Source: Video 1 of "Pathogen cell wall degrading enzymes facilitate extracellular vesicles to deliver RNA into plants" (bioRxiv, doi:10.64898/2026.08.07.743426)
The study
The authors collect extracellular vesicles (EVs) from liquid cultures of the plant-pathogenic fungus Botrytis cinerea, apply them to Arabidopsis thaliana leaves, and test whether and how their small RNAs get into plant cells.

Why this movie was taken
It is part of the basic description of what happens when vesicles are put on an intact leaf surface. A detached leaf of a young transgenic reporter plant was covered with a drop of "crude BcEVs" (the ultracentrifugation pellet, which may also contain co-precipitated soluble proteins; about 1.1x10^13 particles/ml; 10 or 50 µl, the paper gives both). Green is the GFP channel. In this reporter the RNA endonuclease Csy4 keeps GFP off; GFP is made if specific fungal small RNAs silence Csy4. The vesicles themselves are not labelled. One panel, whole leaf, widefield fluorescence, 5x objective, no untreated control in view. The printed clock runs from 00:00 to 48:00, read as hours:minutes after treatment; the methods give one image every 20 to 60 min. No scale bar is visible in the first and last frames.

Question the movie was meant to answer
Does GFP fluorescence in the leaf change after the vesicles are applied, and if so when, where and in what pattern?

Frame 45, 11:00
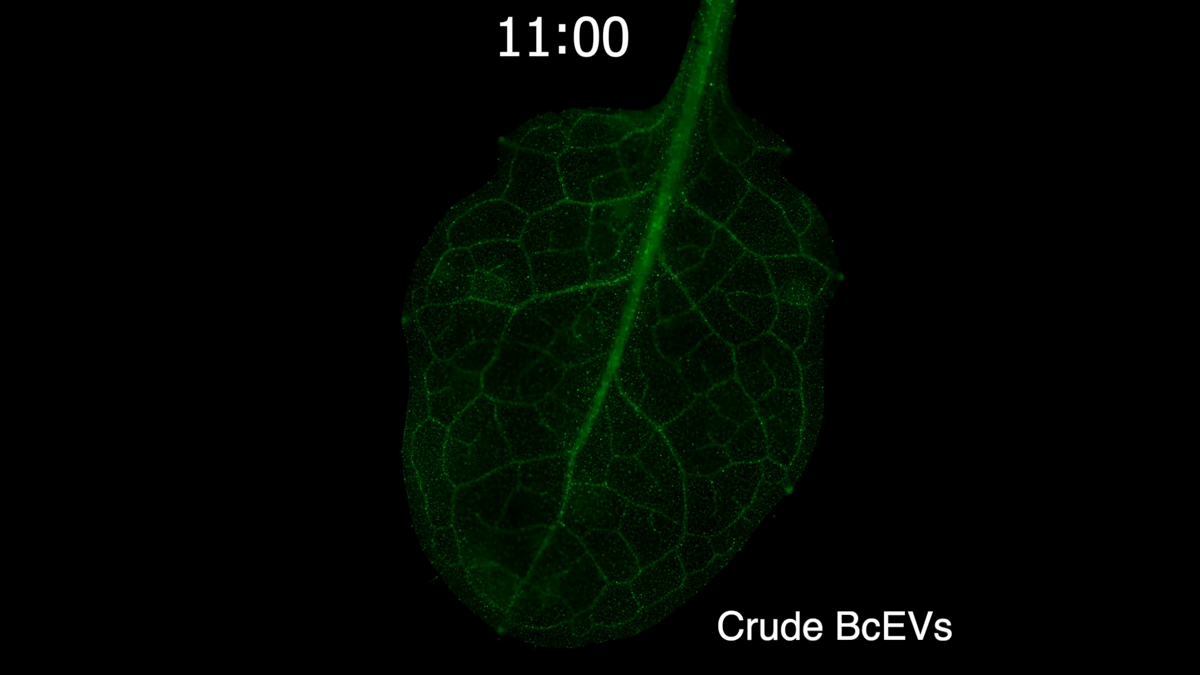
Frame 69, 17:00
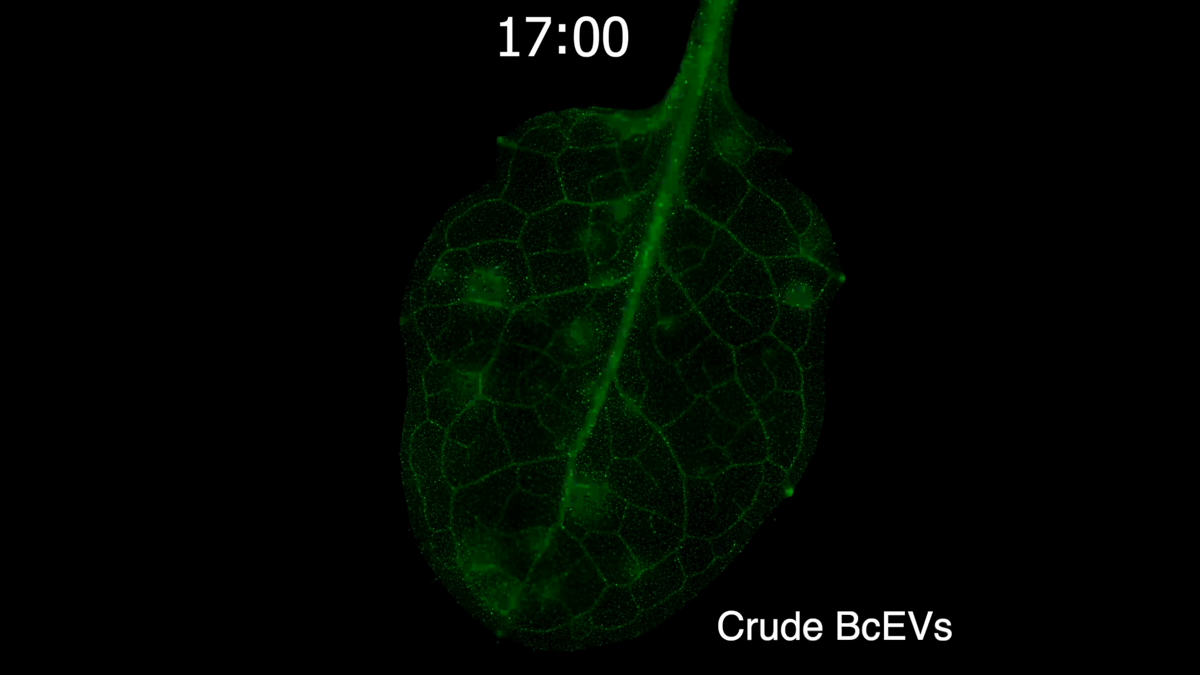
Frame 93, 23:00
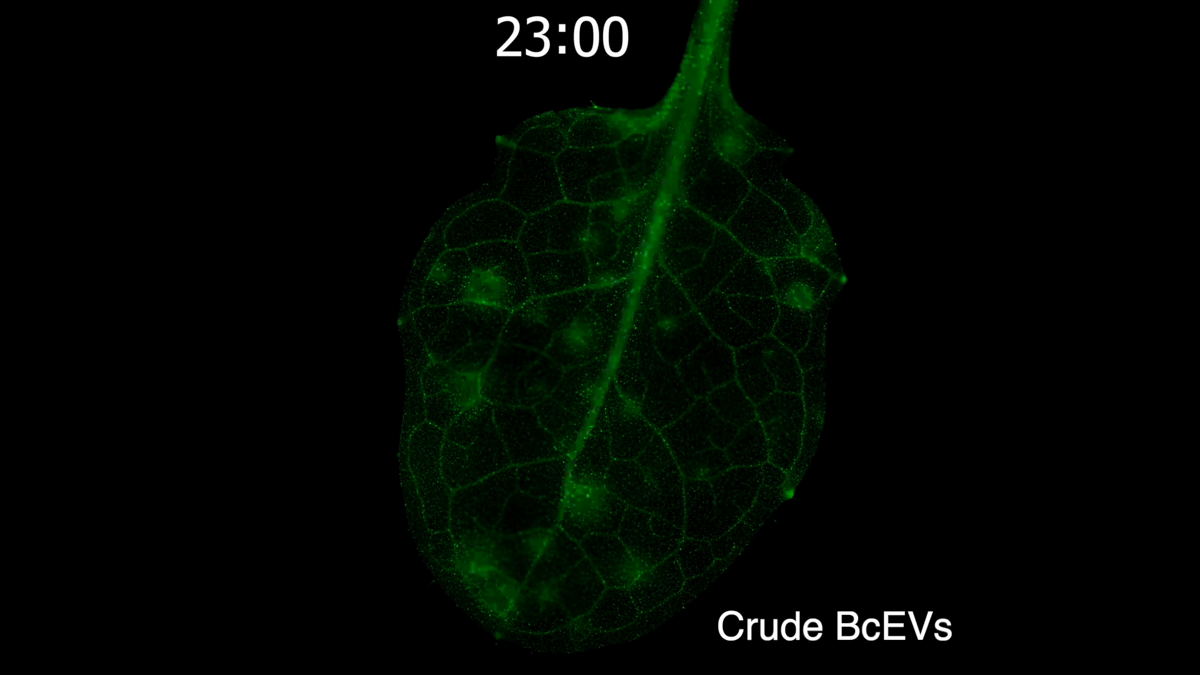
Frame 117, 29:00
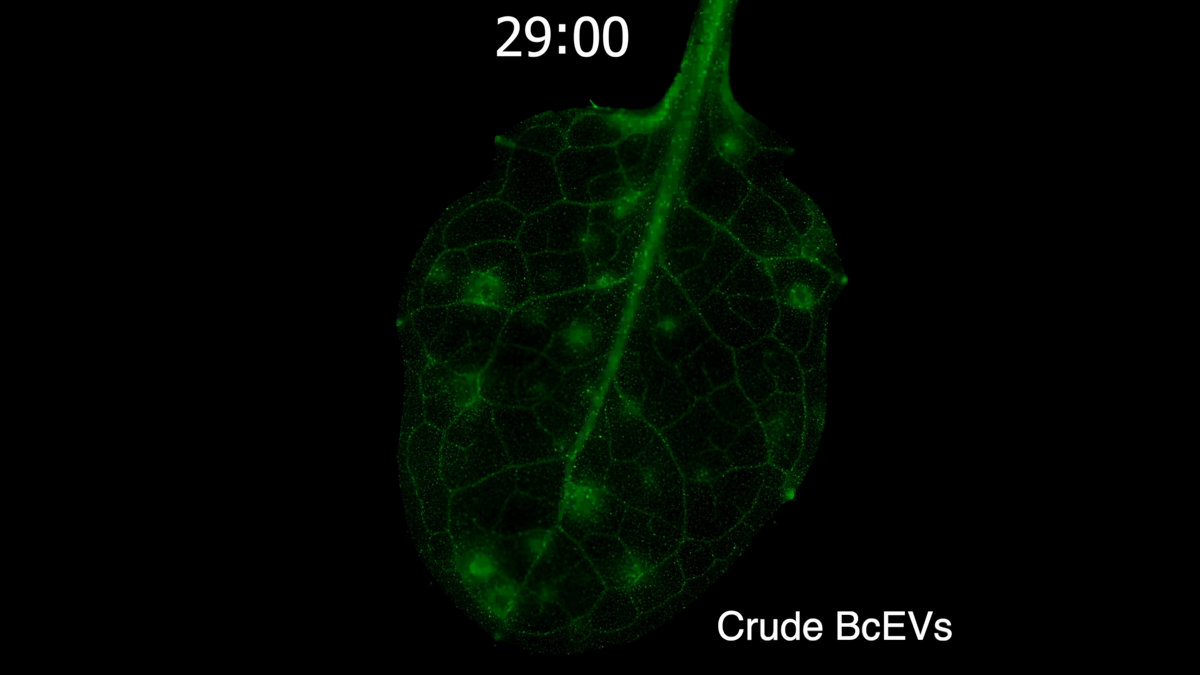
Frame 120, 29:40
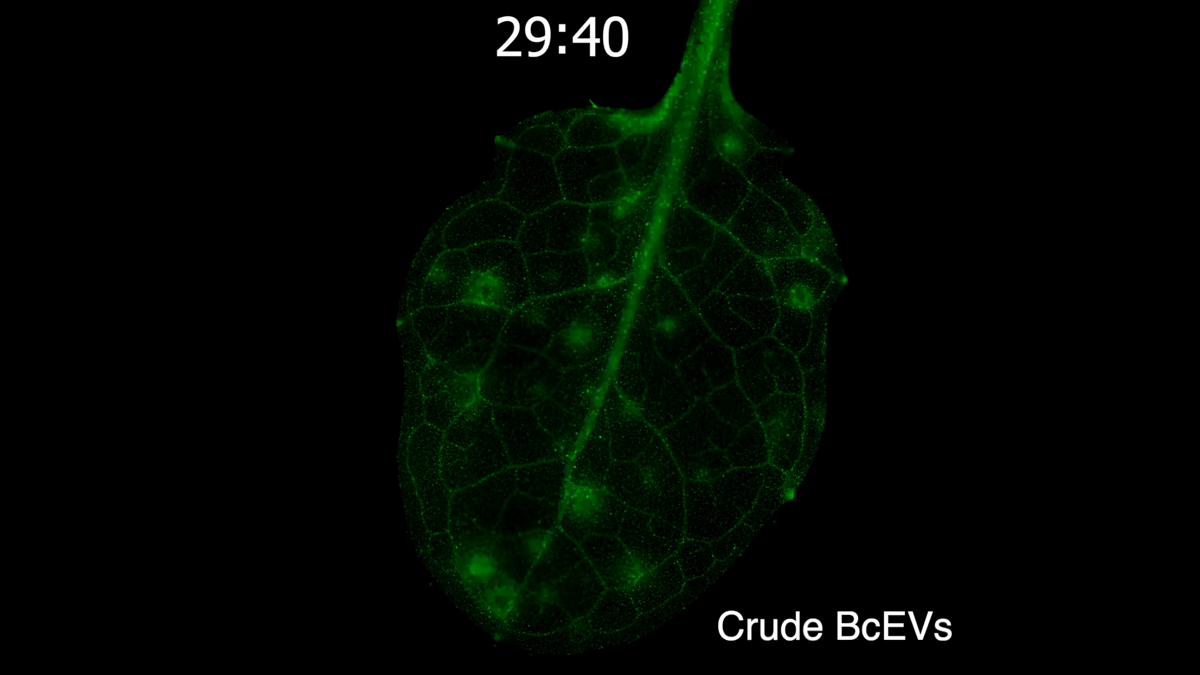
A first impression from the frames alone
Responding cells form a sparse array of compact, separate islands, as if each surrounds a discrete structure such as a trichome base. Seen: more than a dozen round islands appear at different times, stay well separated, do not merge, and are similar in size by the end, while tissue between them stays dim. Random wetting by one drop would be expected to give larger irregular patches. Established: trichomes on young Arabidopsis leaves are spaced by lateral inhibition and sit on a ring of socket cells. Inference: trichome bases or their cuticle defects may be preferred places for cargo entry, liquid retention, strong reporter output or stress. Trichomes are not resolved here, and sparse entry at random sites could also give a spaced look.

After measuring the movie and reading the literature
Leaf response spots probably sit around leaf hairs
After fungal vesicles are put on one Arabidopsis leaf, a silencing reporter lights up in 16 separate spots, probably at leaf-hair bases as the source paper already proposes, although the movie does not show the hairs.

The test that would settle the idea cannot be run here. Leaf hairs are not visible in this movie, no brightfield of the leaf is given and no hairless line was found in the material I read, so none of the 16 islands can be assigned to a hair from the movie. What follows is indirect.

A whole Arabidopsis leaf was covered with crude Botrytis vesicles and a silencing reporter was followed for two days. The response is not a sheet. In this one leaf 16 islands (17 with one weak site) appear at fixed positions from about 8 to 15 hours; the same detector finds none earlier. The leaf moves by about a pixel and the island cores are not saturated. The first reader overstated their uniformity: final radii differ about threefold, brightness about eightfold, one clearly fades, and two share a halo.

The evidence for a structure at the centre is mixed. Islands are 1.24 times farther apart than random points (p = 0.04), but allowing for their size removes significance (p = 0.11-0.14), with modest power. A stable dark centre is present in 3 of 16. No hair shadow is found at the centres before activation.

The paper supplies the direct evidence, from few examples. One island is linked to confocal images showing responding cells around a branched hair, and a buffer-treated hair shows none. One arrow in another leaf marks activity around trichomes. The text names trichome basal cells as a likely entry route and cites this movie. Compact patches recur in other crude-vesicle leaves, including 7 of 7 in one figure, and are absent after heating or proteinase. Cuticle and wall stains overlap such patches, and the non-vesicle fraction can mark the wall without switching on the reporter. This fits barrier damage plus cargo. Whether hair bases admit cargo, hold liquid or report more strongly is untested; zinc work shows that bright hair bases need not be the main route.

The paper says the signal expands from the hair base. I see early widening, then a split: by 47 hours half-maximum width has shrunk in 8 of 17, grown in 5 and stayed in 4, unchanged by matching sharpness, but at fixed brightness 5 shrink and 7 grow. This does not contradict the paper, and I withdraw any general claim of arrested spread.

So the observation is partly confirmed, its interpretation partly supported, and the finding is already in the source paper. Brightfield registration of this leaf and a gl1 reporter would settle it.

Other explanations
1) Random entry or accidental cuticle wounds, about 20%: size-corrected spacing does not exclude it (p = 0.11-0.14) and 13 of 16 islands lack a stable dark centre; the hair-centred close-ups argue against it for at least one island.
2) Hair bases hold liquid or enzymes rather than being permeable, about 25%, can act together with entry: untested. The standard assay uses a cover slide.
3) Socket cells simply report more strongly, about 10%: an infiltrated leaf responds broadly (Fig. 1A, 4/5), against this as the sole cause.
4) Vein junctions as sites, about 15% for a minority: of 11 strong peaks, 4 lie within 2.2 px of the vein mask but 5 lie 10 px or more away; blade median 5 px.
5) Stress autofluorescence, about 5%: the anti-GFP blot rises with crude vesicles and not VIB, but wall damage and GFP coincide.
6) Drift, saturation or display artefact, under 3% as the cause of islands.

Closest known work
Nearest: the source preprint itself (opened), same claim and same movie; nothing of the main finding is left as new.
PMC5920297 (passages opened): foliar zinc gathers at about 29% of soybean non-glandular hair bases, but uptake does not follow hair density. Same hotspot idea; different cargo, species and readout.
PMC10766185 (passages opened): same reporter with living Botrytis; a trichome is only a landmark in the passages I read.
PMC10255901 (passages opened): hairs as a nutrient uptake route.
PMC10359353 (passages opened): Botrytis vesicles enter Arabidopsis cells by clathrin-mediated endocytosis; searches for 'trichome' and 'hydathode' returned nothing.
PMC7297541 (abstract only): earlier Csy4/GUS reporter.
What is left as new: only my counts of spacing, rings and width change.

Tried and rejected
First spacing test found no departure from random but counted two rings twice; repeated with merged islands. Search for a hair shadow or bright base before activation: core/ring ratios at 06:00 were 0.72-1.59 in 15 islands, median 0.99, no consistent sign. The general claim that islands stop spreading, in my first draft, is withdrawn: 5 of 17 grow at half-maximum and 7 of 17 at fixed threshold. Fixed-threshold radii are also biased by brightening and by neighbours (C, D). Sharpness change as the cause of narrowing was tested by matched blur and did not change the counts. Video S2 is not a matched control.

